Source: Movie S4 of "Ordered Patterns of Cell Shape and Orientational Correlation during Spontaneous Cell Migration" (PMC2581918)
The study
The authors film single Dictyostelium discoideum cells at low density, with no chemoattractant or nutrients, in two developmental states (vegetative and starved). From each image they extract the cell outline and measure the distance from the centroid to the edge in every direction over time, and they also track the centroid. They compare wild-type cells with cells in which PI3K and/or PTEN is lost or inhibited.

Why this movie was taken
It is one of the example recordings of untreated wild-type cells, here a starved one (strain AX-2, about 6-7 h without nutrients, in phosphate buffer at 22 °C). It is a single panel of phase contrast, 20x objective, with no fluorescent marker. The methods give one image per second, with recordings of about 500-600 s; the file has 300 frames, so whether each frame is 1 s apart is not certain. No clock or scale bar is visible in the first and last frames.

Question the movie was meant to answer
How do the outline and position of a single starved cell change over time when there is no external cue, and is there any regularity in those changes?

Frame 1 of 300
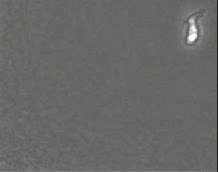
The system is a single starved Dictyostelium amoeba crawling on a bare surface. In such cells, from other work, Arp2/3-driven actin assembly pushes out pseudopods, while myosin II contracts the rear and sides and keeps them from protruding. Ras, PI3K and PTEN help set where actin assembles, PI3K making PIP3 at the membrane and PTEN removing it, and this circuitry can excite itself without any attractant. After 6-7 h without food, cells have entered the developmental programme, express cAMP receptors and usually become elongated and polarised. With no imposed gradient and no neighbour in view, any pattern in this cell's outline should come mainly from its own cytoskeleton and signalling, which is what the recording probes.

The cell is already polarised: its body is several times longer than wide, with a rounded, phase-bright end where the cytoplasm is probably thickest. The opposite end narrows into a thin, dark, bent extension, with a small spur on the other side of the bend. I read the thick end as the front and the thin process as the trailing tail, nearly emptied of cytoplasm, with the spur probably the remnant of an old protrusion. One frame cannot exclude that the thin process is instead a new pseudopod; the direction of travel will decide.

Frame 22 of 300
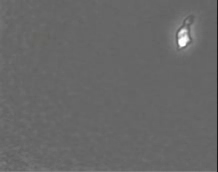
The cell is crawling with its thick end in front, which settles the polarity: the thin, bent process is the tail, and it is dragged along behind the body and shortens over the interval.

At the thick end the cell first pushes out a small bulge, then a thin, dark, flattened extension that by about frame 11 spans the front. Thin and nearly free of bright cytoplasm, it is probably a sheet of newly assembled actin that excludes organelles. By frame 13 it has two lobes with a gap between them. By frame 19 bright cytoplasm has entered one lobe, and by frame 22 the body fills most of the front, leaving the other lobe as a small side corner. Protrusion therefore comes first and the cell body follows.

Meanwhile the spur near the tail is absorbed and the tail draws in toward the body, with a small swelling behind a narrow neck. Myosin II contraction and release of rear adhesions would explain this, though neither is visible here.

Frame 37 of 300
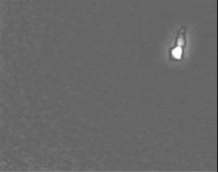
The cell goes through a second round of protrusion and filling, this time starting from one corner of the front. By frame 25 that corner pushes out a new pseudopod, which by frames 27-29 is a slender arm set at a steep angle to the body axis, while the leftover corner on the opposite side is smoothed away. The cell thus commits to one site; Ras/PI3K activity and actin assembly probably concentrate there while the cortex elsewhere pulls back.

Bright cytoplasm then enters the arm, fills it by frame 32, and by frames 35-37 forms a broad front joined by a waist to a narrower, dimmer body. Contraction behind probably helps drive this forward transfer. The arm widens on its forward side, with a thin dark margin ahead of the cytoplasm, so the sideways start gives only a modest turn.

The tail follows and its swelling narrows. Two rounds are too few to call a rhythm.

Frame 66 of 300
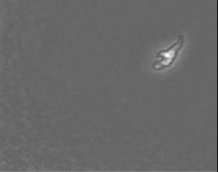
The cell first gathers itself up, then stretches and splits its front, the third round of protrusion. Through frames 37-47 the leading edge stalls and even draws back slightly, while cytoplasm leaves the waist and the cell shortens into a compact, very bright body with a thin tail. Rear contraction with little protrusion ahead would produce this, probably through myosin II.

At frame 49 a small pseudopod restarts at the front and takes in some cytoplasm by frame 53. By frames 55-56 a thin, dark margin has spread from it to one flank, and by frame 58 there are two pseudopods with a notch between them, a flank arm and a forward arm. The tail tip barely moves meanwhile, so the cell elongates, and its body dims, probably because it flattens as material spreads forward.

The pseudopods seem to compete: the flank arm, on the side toward which the body has been turning, reaches further at frame 61, but by frame 66 it has shortened while the forward arm has lengthened and taken in cytoplasm. Limited actin machinery or membrane tension could favour one arm. Shortening and elongation alternate here, but the rounds so far are unevenly spaced.

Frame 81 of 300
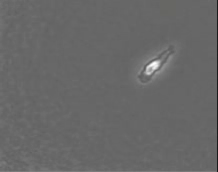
The cell settles the contest between its two pseudopods and becomes a streamlined, single-fronted crawler. The winning arm widens into a blunt front by frame 69 and takes in most of the bright cytoplasm by frames 71-73. The losing arm shrinks to a pointed spur that stays nearly fixed on the substrate while the body moves past it, so it ends up on the flank and is gone by frame 79. Protrusion has probably stopped there, with cortical tension, perhaps from myosin II, flattening what remains.

From frame 73 a thin, dark margin grows ahead of the cytoplasm and is a broad cap by frame 81, probably fresh actin assembly. This fourth protrusion continues the existing axis and does not split.

The tail tip barely moves until about frame 73, then follows steadily, consistent with rear adhesions releasing. Because the cell lengthens slightly without first gathering itself up, shortening is not a required step before each new protrusion, which weakens the simple alternation I described.

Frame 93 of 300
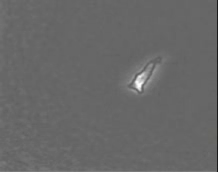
The cell turns its single front into a two-cornered one while its rear catches up. At first the cap widens, sending a small dark bump from one corner by frame 83. Bright cytoplasm then fills the cap through frames 85-89, again following the protrusion. From frame 89 the corners sharpen into points, and by frame 93 the edge between them is concave. Actin assembly probably persists at the two corners while cortical tension holds the middle straight or draws it in; anchorage of the corners could contribute. The fourth protrusion therefore does split, later than my last note allowed.

The corner opposite the early bump now holds most of the bright cytoplasm, but neither pseudopod has clearly won.

The tail tip advances farther than the front, so the cell shortens modestly. A small knob behind a narrow neck shows at the tail in frames 85-89, then becomes less distinct as the body tapers into it. Rear contraction probably pushes cytoplasm forward, so rear advance here overlaps with front remodelling.

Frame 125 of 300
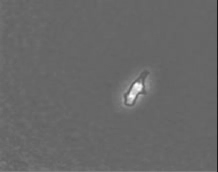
The cell goes through a second clear gathering-up, then protrudes again. Neither corner of its front wins: both are blunted by frame 98, and only a small spur remains at one of them by frame 104. The leading edge barely advances while the tail tip keeps coming forward, so the cell packs its cytoplasm into a short, very bright body by frames 104-114, behind a narrow, beaded tail. Rear contraction, probably by myosin II, while actin assembly is weak in front would explain this rounding.

The cell starts a small bulge at frame 109, and by frame 114 has a thin, dark margin across the front. By frame 120 it extends several small pseudopods at once, probably separate sites of actin assembly. By frame 125 one front has filled with cytoplasm, and the body lengthens and dims. An outlying pseudopod stays nearly fixed on the substrate as a flank spur, like the earlier loser.

This restores some support for alternating shortening and elongation. The compact phases are roughly 65 frames apart, but two do not establish a period.

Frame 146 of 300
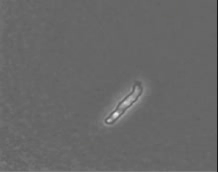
The cell stops splitting its front and stretches into its longest, slimmest shape of the recent rounds. It narrows to a single pseudopod at one front corner by frame 129, which bright cytoplasm fills by frame 132. A dark cap, probably fresh actin assembly, then forms at its tip by frame 135 and fills by frame 143. These two steps share nearly the same axis, so the cell probably keeps rebuilding actin close to the site of the last protrusion, while tension along its sides suppresses competitors.

The front advances about twice as far as the tail tip, which moves little until about frame 135 and then follows more steadily. The cell therefore lengthens by about a third and dims as its contents spread out. The flank spur stays nearly fixed while the body slides past, and is absorbed near the rear by frame 143.

This is the extended phase after the last compaction, but it contains two smaller protrusions, so a length cycle, if real, is slower than individual protrusion.

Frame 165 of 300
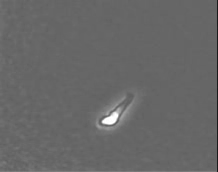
The cell gathers its contents toward the front for a third time, then turns. Its front broadens into a blunt, two-cornered end by frame 149 but gains little ground through frame 159. Meanwhile the tail tip moves forward about twice as far as the front, so the cell shortens by roughly a sixth. Bright cytoplasm, spread along the body at frame 146, collects behind the front and swells into a thick mass by frames 159-162, leaving a narrow, dark tail. Rear contraction, probably by myosin II, would squeeze cytoplasm forward this way while actin assembly in front is weak.

By frame 162 the cell extends a thin pseudopod from one front corner at an angle to its axis, and by frame 165 bright cytoplasm has entered it, bending the front. Protrusion thus resumes before the tail is fully drawn in, so the two phases overlap.

This supports recurring compaction, but the timing is not clearly regular: this one peaks about 50 frames after the last, against roughly 65 before.

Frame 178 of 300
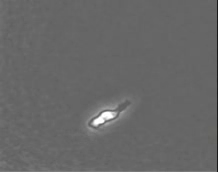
The cell finishes its third gathering-up, then rebuilds its front beside the arm that had just filled. Bright cytoplasm draws back from that arm and packs into a compact body by frame 169, with two small, thin pseudopods at the front corners. One of them takes over: cytoplasm enters it by frame 171, a dark cap, probably new actin assembly, forms at its end by frame 174, and the cap has largely filled by frame 178. The other pseudopod is absorbed, so the front stays single and the earlier sideways bend is mostly straightened. The cell has thus protruded to one side and then to the other.

The tail creeps forward throughout and empties into a short, dark stalk behind a sharp neck, as rear contraction would produce. After frame 169 the front gains more ground, so the cell lengthens modestly and its cytoplasm spreads into two connected masses.

The cell stays close to its shortest length until about frame 169, so this compaction is a plateau beginning before frame 165, not a sharp peak. It follows the last one by roughly 50-55 frames, against about 65 before, so any rhythm remains loose.

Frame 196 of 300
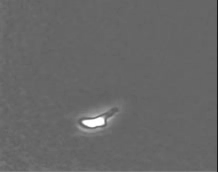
The cell gathers its contents forward again and, while doing so, turns. A small, faint protrusion ahead of the front at frame 181 is gone by frame 184, so it gives no lasting advance. The two connected cytoplasmic masses merge as the rear one drains forward, leaving a very bright wedge in front of a long, dark tail by frame 187. Over the whole interval the tail tip advances about one and a half times as far as the front, shortening the cell by roughly an eighth, only part of it by frame 187. Rear contraction, probably by myosin II, would push the contents forward this way.

By frame 190 a thin pseudopod extends from one front corner, and the front is remodelled around it. The bright body then lengthens along a new axis, bent from the tail by frame 196. The opposite corner advances little and becomes a rear shoulder, perhaps anchored by adhesion.

The cell does not re-extend after forming the wedge: it is slightly shorter still at frame 196. This is therefore an unfinished shortening after a modest extension, and no new compaction peak can be placed yet.

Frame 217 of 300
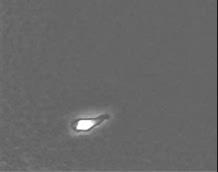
The cell goes on gathering its contents forward, then begins a new protrusion. Bright cytoplasm drains from the rear shoulder, which moves forward more slowly than the body, shrinks to a small knob on the tail by frames 203-207 and is lost by frame 213. The shoulder thus ends up in the tail, as expected if protrusion there has stopped and rear contraction, probably by myosin II, empties it.

A small corner bulges on the flank near the front through frames 199-207 without becoming an arm, and a thin, dark pseudopod at a front corner at frame 210 is gone by frame 213. The front draws back slightly while the tail keeps advancing, so the cell is shortest and roundest near frame 213. By frame 217 a dark cap, probably fresh actin assembly, spans the front, still unfilled, and the cell lengthens again.

This clear compaction completes a slow, uneven shortening under way since soon after frame 180, and comes about 45-50 frames after the last one. That is close to the previous interval and shorter than the one before, so compaction recurs without a fixed period.

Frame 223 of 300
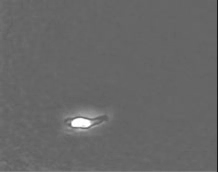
The cell leaves its compact state by filling one protrusion and starting another beside it. Bright cytoplasm enters the cap by frame 219 and fills it by frame 220, favouring one corner, so the body bends away from the tail axis. Contraction behind probably helps push the contents forward once the new front has formed.

The bright cytoplasm then stops advancing, while a small dark bump appears at that same corner by frame 221. By frame 223 it is a thin pseudopod, still unfilled, probably built by fresh actin assembly near the last active site. As in the slim extension before frame 146, successive protrusions arise close together, which suggests a local memory in the signalling or actin network.

The tail tip hardly moves, so the cell lengthens by roughly a tenth, most of it the thin pseudopod. Its body remains thick and bright, so this is early re-extension after the compaction near frame 213, not yet the stretched, dim state.

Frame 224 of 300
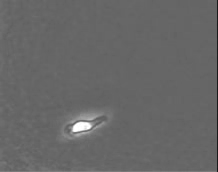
The cell swings its front half sideways around its tail and, in this single step, replaces the narrow corner pseudopod with a broad, dark cap across the whole front. The cap also covers the opposite corner and holds little bright cytoplasm, so it is probably newly assembled actin, not a filled front. This weakens my suggestion that local memory was keeping protrusion at one corner: activity has spread or shifted along the front.

The tail tip stays almost in place and overall length hardly changes, so this is a turn rather than elongation. The bright body moves sideways as a unit without advancing into the cap, and comes closer to alignment with the tail. A weakly attached front pivoting on rear adhesions, with cortical tension straightening the bend, could explain this. Actin assembly at the other corner may steer it, but adhesion is not visible. The cell centre moves about five times its usual distance between images, the largest step so far, so images may have been skipped here and the swing may have been slower than it looks.

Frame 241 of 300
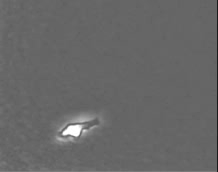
The cell turns its new cap into a real front, splits that front, then starts gathering itself up again. Bright cytoplasm fills the cap by frame 227, nearly in line with the tail, so the sideways swing produced a usable leading edge. The body slims and by frame 230 the front has two corners. By frame 233 these are spread widely, with a thin, dark margin between them, probably fresh actin assembly.

Cytoplasm first pours into the flank-side corner, making a bright wedge by frame 235, while the forward corner remains a narrow arm across a notch. By frame 241 the forward arm has filled too and the flank corner is blunter and has gained no ground, so the forward arm may be winning, though both persist.

The front hardly advances after frame 233, while the tail tip comes forward and the tail empties into a thin stalk. The cell shortens by nearly a tenth, probably through rear myosin II contraction. The extension after frame 213 was therefore brief, another irregular interval.

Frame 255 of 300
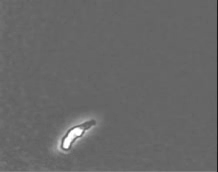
The cell settles its split front, gathers itself up briefly, then steers into a turn with one new pseudopod. The forward arm wins, as I suspected: it is blunt and full by frame 243, while the flank corner shrinks and is nearly absorbed by frame 246. The tail tip creeps forward and the cell is shortest near frames 244-246, consistent with rear contraction, probably by myosin II, during a lull in protrusion.

A thin, dark margin, probably fresh actin assembly, then forms at the winning arm's front on the side facing the lost corner, and is a clear cap by frame 248. Cytoplasm starts entering by frame 250, fills it by frame 253, and pushes on to a rounded tip by frame 255. The tail hardly moves, so the cell stretches into a slim, bent shape. The winning arm therefore sets the site of the next protrusion but not its exact direction.

This compaction is brief but not slight: since frame 233 the cell has shortened by about a sixth. It comes roughly 30 frames after the one near frame 213, so shortening recurs without an even interval.

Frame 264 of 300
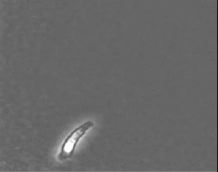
The cell keeps stretching and begins another protrusion at the front it has just built, now favouring the opposite side. The rounded tip flattens into a blunt, two-cornered end by frames 257-258. From frame 259 a dark margin, probably fresh actin assembly, thickens at the corner on the outer side of the bend, and by frame 264 it is an unfilled cap reaching furthest there. The last protrusion turned the cell one way, and this one steers partly back. In other studies, starved Dictyostelium in buffer places successive split pseudopods alternately left and right about three times as often as twice on one side [PMC2668753]; this reversal fits that but does not establish it.

The front advances roughly three times as far as the tail tip, so the cell's end-to-end length grows by about a seventh, part of it because its bend opens into a gentler curve. The bright cytoplasm divides into two masses by frame 259, then the rear one dims and thins while the front one stays bright. Contents are probably moving forward as the rear body flattens, before any strong tail retraction. This is the extended phase after the brief compaction near frame 245.

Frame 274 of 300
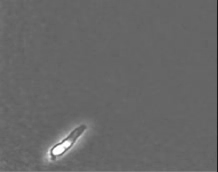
The cell completes its steer back, then begins gathering its contents forward. Its outer front corner wins: by frames 266-267 it has extended into a slender, dark arm, probably filled with fresh actin assembly, while the opposite corner lags. Bright cytoplasm starts entering by frame 269 and by frame 274 reaches almost to the front edge, leaving only a small dark knob, which could be the remnant of the arm or a new start. The bend straightens as this happens, so the new pseudopod reset the body axis and cancelled most of the previous turn, strengthening the case for one left-right reversal.

The front gains almost no ground after about frame 267, while the tail tip keeps advancing and the rear empties into a dim, narrow stalk. The cell has shortened by roughly a tenth from its longest, consistent with rear contraction, probably by myosin II, outpacing protrusion. This looks like the start of another compaction, but its peak cannot be placed yet.

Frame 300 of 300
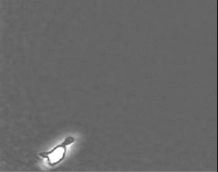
The cell completes the gathering-up it had begun, then starts new protrusions. The two cytoplasmic masses merge into one very bright, rounded body by frame 283, while the rear empties into a dark knob behind a sharp neck. The tail tip keeps advancing while the main front hardly moves, so the cell is roughly a fifth shorter by frame 287 than at 274, as strong rear contraction, probably by myosin II, would produce. The small front knob at frame 274 is gone by frame 278, and a bump at one front corner at frames 280-283 shrinks again by 287, so neither founds a lasting arm.

At frames 290-292 a new dark pseudopod grows from the front, and by frames 294-295 it is a broad lobe joined to a thin margin along the front edge, probably fresh actin assembly. Bright cytoplasm fills the margin beside it by frame 298, so the main front advances again, while the lobe itself narrows to a slender, unfilled prong angled away from the body at frame 300. The split is unresolved when the movie ends, so a turn is only suggested.

Compactions thus recur near frames 44, 114, 165, 213, 245 and 287, about 30 to 70 frames apart, supporting a loose, internally generated alternation rather than a fixed period.

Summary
A starved Dictyostelium amoeba moves itself with no external cue by building pseudopods in front and pulling in its rear. Thin, dark protrusions, probably fresh actin assembly, form first, and bright cytoplasm follows (frames 1-37). Rear contraction, probably by myosin II, and adhesion release then bring the tail forward, although phase contrast shows no molecules.

The cell alternates irregularly between two states. When protrusion stalls and the tail catches up, its contents pack into a short, bright body, near frames 44, 114, 165, 213, 245 and 287. When protrusion outpaces the tail, the cell lengthens and usually dims, most strongly near frames 147 and 268. Smaller protrusions occur within these phases, and the two overlap. The front often splits; usually one arm fills and the other shrinks (61-81, 233-246), but at 93-104 both corners fade. The cell keeps one polarity throughout and ends compact, with a filled front and an unfilled side pseudopod (frame 300).

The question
The clearest regularity is a persistent front-to-tail elongation. Measured from the centroid, the outline has two long directions roughly opposite each other in almost every frame, and the cell averages about three times longer than wide. Its long axis drifts over only about 70 degrees. In the study's other two starved wild-type recordings the axis swings through about 150 and 255 degrees, so neither keeps one axis as this cell does. The centroid moves about four cell lengths on a nearly straight course (net distance 0.96 of path length, against 0.75 and 0.63 in those cells). Length rises and falls along this axis, but its minima are about 70, 50, 50, 30 and 40 frames apart, and I found no period that stands out convincingly from random drift. A rhythm over so few cycles cannot be excluded. The frame interval is uncertain, and one cell cannot show how common this behaviour is.

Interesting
1. Losing pseudopods stay nearly fixed on the substrate while the body passes, becoming flank spurs (66-75, 125-143). They may be adhesive anchors that steady turning. I am confident of the behaviour, unsure of the function. Imaging contacts by interference reflection or TIRF, and repeating it in talin-null cells, would test this.

2. The course is straight although the heading swings from side to side by about 35-90 degrees, most clearly from frame 180 to 272, where it reverses repeatedly (extremes near 180, 190, 210, 225, 234, 254 and 272). Winning pseudopods often change sides too (163 then 171, 250 then 264). In other starved cells, alternating split pseudopods keep direction this way [PMC2668753], and a model explains it by a lasting local excitability where a pseudopod was [PMC3310873]. Confidence is moderate for zigzagging, low for memory as its cause; the largest step, at 224, may include skipped images. Scoring left-right sequences in many cells against shuffled sequences would test it.

3. Advance per frame falls by roughly 30% from the first 93 frames to the last 59, most of it before frame 178, while the tail often ends in a dark knob and the body is generally brighter late on. Weaker spreading or slower tail release could explain this; focus or frame timing could contribute. Confidence is moderate for slowing, low for cause. Timed 3D imaging with traction measurements would test it.

